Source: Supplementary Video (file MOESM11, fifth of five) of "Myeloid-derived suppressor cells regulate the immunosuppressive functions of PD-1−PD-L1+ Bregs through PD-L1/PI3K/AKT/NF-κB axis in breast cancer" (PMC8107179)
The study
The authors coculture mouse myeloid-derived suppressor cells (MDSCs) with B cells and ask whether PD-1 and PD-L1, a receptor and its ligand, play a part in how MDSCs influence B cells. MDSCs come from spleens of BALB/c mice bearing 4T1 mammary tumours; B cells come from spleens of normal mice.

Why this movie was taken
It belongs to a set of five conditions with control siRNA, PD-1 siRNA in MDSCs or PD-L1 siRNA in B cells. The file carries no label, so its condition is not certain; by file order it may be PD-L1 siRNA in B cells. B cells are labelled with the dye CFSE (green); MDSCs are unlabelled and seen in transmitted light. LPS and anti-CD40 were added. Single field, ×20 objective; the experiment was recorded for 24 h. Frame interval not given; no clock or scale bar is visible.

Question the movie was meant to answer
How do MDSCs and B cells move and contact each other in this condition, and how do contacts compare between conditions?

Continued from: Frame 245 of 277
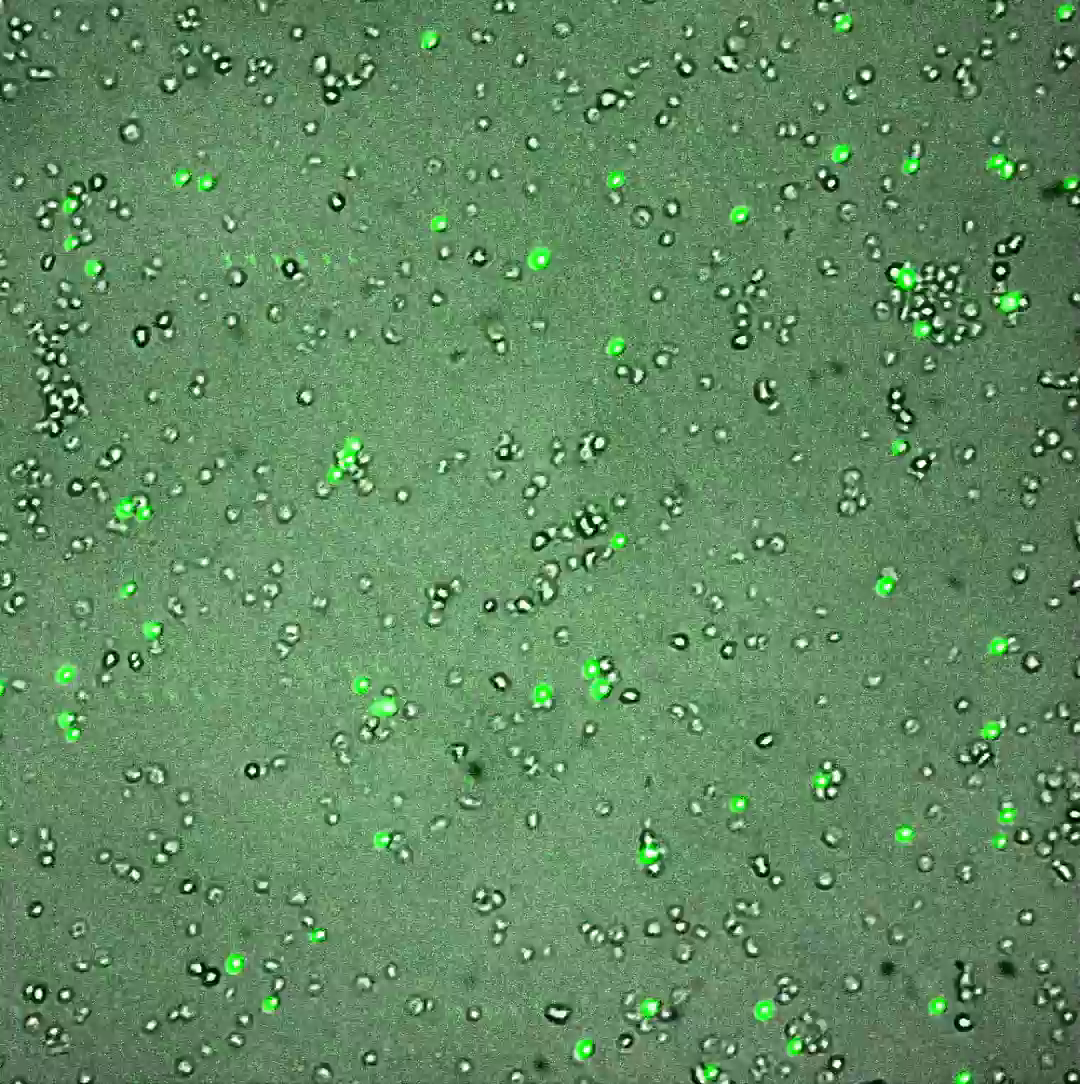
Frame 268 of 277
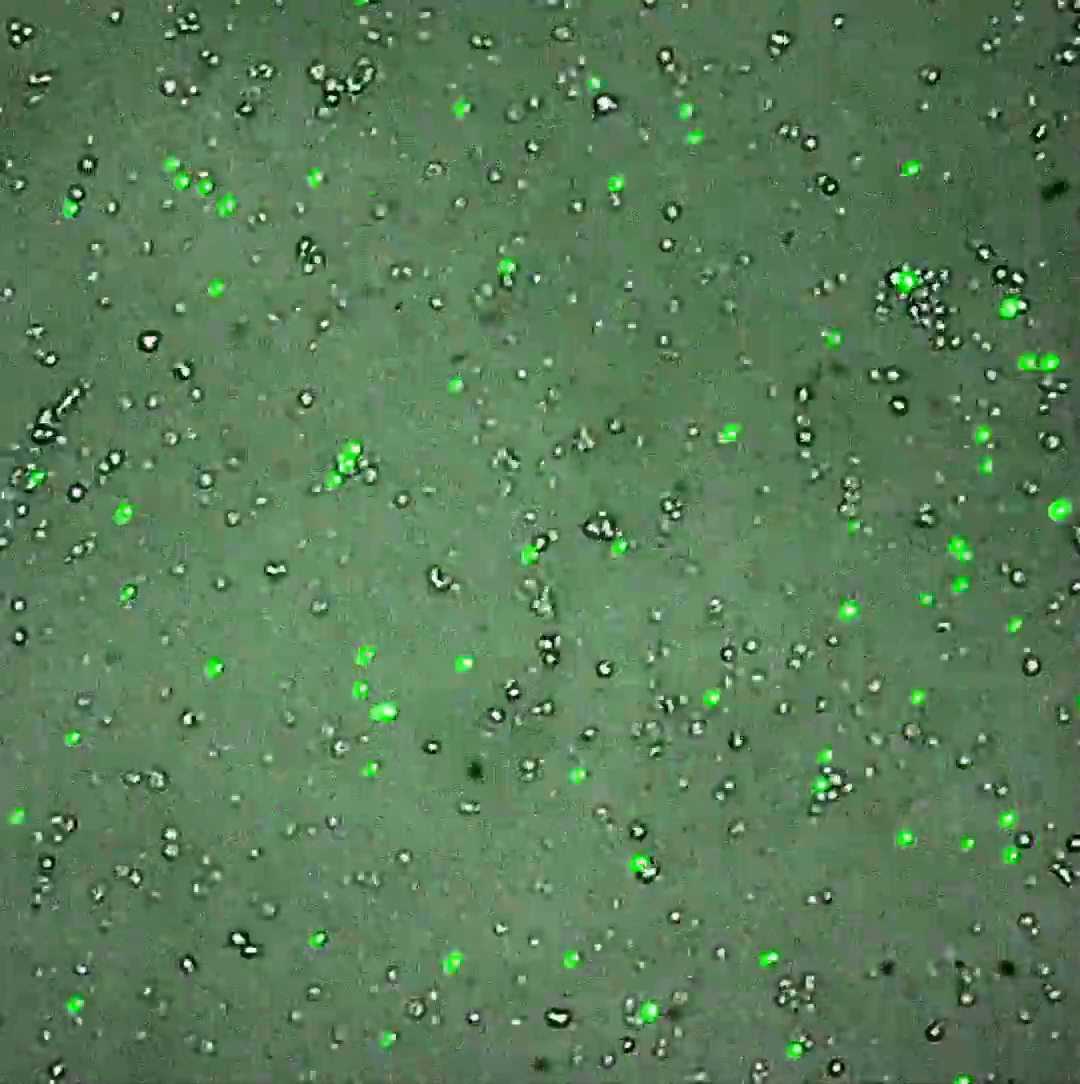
The stream is bringing in a fresh wave of B cells, and these add to anchored ones without any sign of division. In the upper left, a pair of B cells holds its place throughout; a third joins midway and a fourth late, leaving a short chain. Adhesion promoted by LPS and anti-CD40 could retain them, but the late arrivals may simply be queuing behind an obstacle.

Long-lived mixed contacts remain selective. Both upper-right B cells, the B cell under the central clump and the dim B cell in the lower-right clump stay put, while the recent arrival at the upper-right clump's edge leaves early. That clump looks sparser, so its tightening may not have lasted, though encoding fades cells here.

The lower-centre mixed group shifts sideways and then back without parting. This favours adhesion between its B cell and probable MDSC partner, and weakens simple downstream drift as the explanation for its creep. PD-L1 dependence still cannot be judged.

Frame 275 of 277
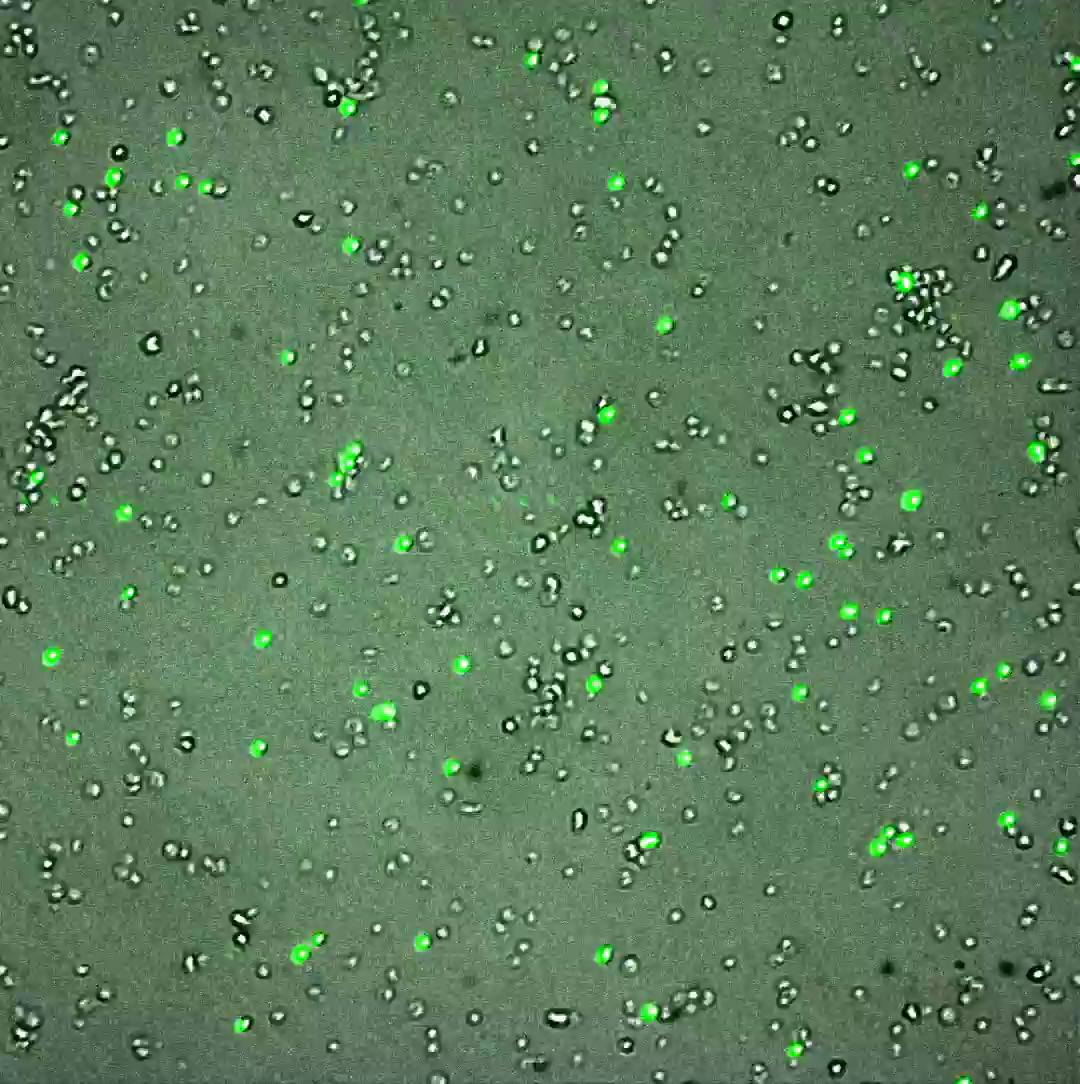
The stream keeps sorting B cells into brief visitors and a few long-held cells. In the upper left, both late arrivals leave while the original pair stays, so that chain was mostly queuing rather than activation-driven aggregation. At lower right, a B cell that had kept its place through most of the movie is struck by two followers, and the trio then shifts downstream together. Collision formed this group, not division; it probably broke the resident cell's grip on the dish, and B–B adhesion may be holding the trio, but the shared movement is too brief to prove that.

Both upper-right mixed contacts persist, and with cell outlines restored the clump there is still about twice as dense as the field average, so its apparent thinning was at most partial. The lower-right clump keeps its dim B cell but loses the B cell beside it. The lower-centre B cell now sits on another face of its unlabelled partner, consistent with flexible adhesion. By contrast, the central clump has edged away from its long-fixed B cell, which stays put. Dish grip, rather than an MDSC, therefore probably anchored that B cell.

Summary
MDSCs restrain lymphocytes through soluble products and, in some settings, contact, while LPS and anti-CD40 push B cells toward activation. Here, flow brought these populations together and adhesion determined which cells stayed. At frame 1 most B cells were scattered among about eight times as many unlabelled cells, mainly MDSCs. Most B cells were then carried in one direction, one to two cell diameters per new image at first and two to three from about frame 105, meeting anchored cells and usually leaving. A few mixed contacts lasted. A lower-right B cell kept an unlabelled neighbour from frame 1 to 275: fixed until about frame 215, the pair then loosened, turned and shifted without parting. Two drifting upper-right B cells were caught beside anchored unlabelled cells at about frames 90 and 98 and stayed to frame 275. One large B cell crawled slowly, circled another B cell (frames 148–168), left it and then moved upstream (frames 200–220). No B-cell division was evident; mouse splenic B cells given LPS show no detectable dye dilution at 24 h (PMC12139899). Each image is repeated two or three times, and elapsed times cannot be assigned reliably.

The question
This movie answers partly how the cells move and meet, but not how conditions compare. B cells moved mainly with the flow; one probably crawled. Most contacts were transient, as when B cells left the left-edge clump by frame 180, and a minority lasted. Dish grip can mimic adhesion: the central clump edged away from its fixed B cell by frame 275. Better evidence for mixed adhesion comes from the lower-right pair, which moved as a unit late on, and from B cells held on the downstream side of an unlabelled cell, where blockage cannot keep them. Three of the four companion movies show larger mixed clumps, and in two of these the cells barely move; the fourth is denser and dispersed. Their conditions are unlabelled and their densities, times and flow unmatched, so with unlabelled cells unidentified and no PD-L1 readout, no PD-1/PD-L1 effect can be inferred.

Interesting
1. Unlabelled cells gathered twice around one upper-right B cell, by frame 170 and again by 245–250, reaching two to three times the field's average density and thinning almost to average between. The B cell also crept about two to three cell diameters relative to other anchored cells between frames 100 and 200 while keeping unlabelled neighbours. It may nucleate an MDSC cluster, or merely obstruct flow. I am confident of the accumulation, not its cause. Flow-free imaging with Gr-1 and CD11b labels, and beads as inert obstacles, would test this.

2. Left of centre, a drifting B cell joined a fixed one at about frame 30, and a B-cell cluster remained there to frame 275 while most B–B contacts failed. A subset may be more adhesive, or shared dish grip may hold them together. Persistence is fairly certain; adhesion is not. LFA-1/ICAM-1 blockade and a non-adhesive surface would separate these possibilities.

3. The large crawling B cell moved at about a seventh of the stream's speed from about frame 105, across and then against the flow, before turning downstream after frame 220. Mouse marginal-zone B cells can migrate upstream (PMC10651737), but being carried by an unlabelled cell beneath is not excluded. I am fairly sure of the path, less of the mechanism. Higher-magnification imaging of cell shape, with LFA-1 blockade, would test it.

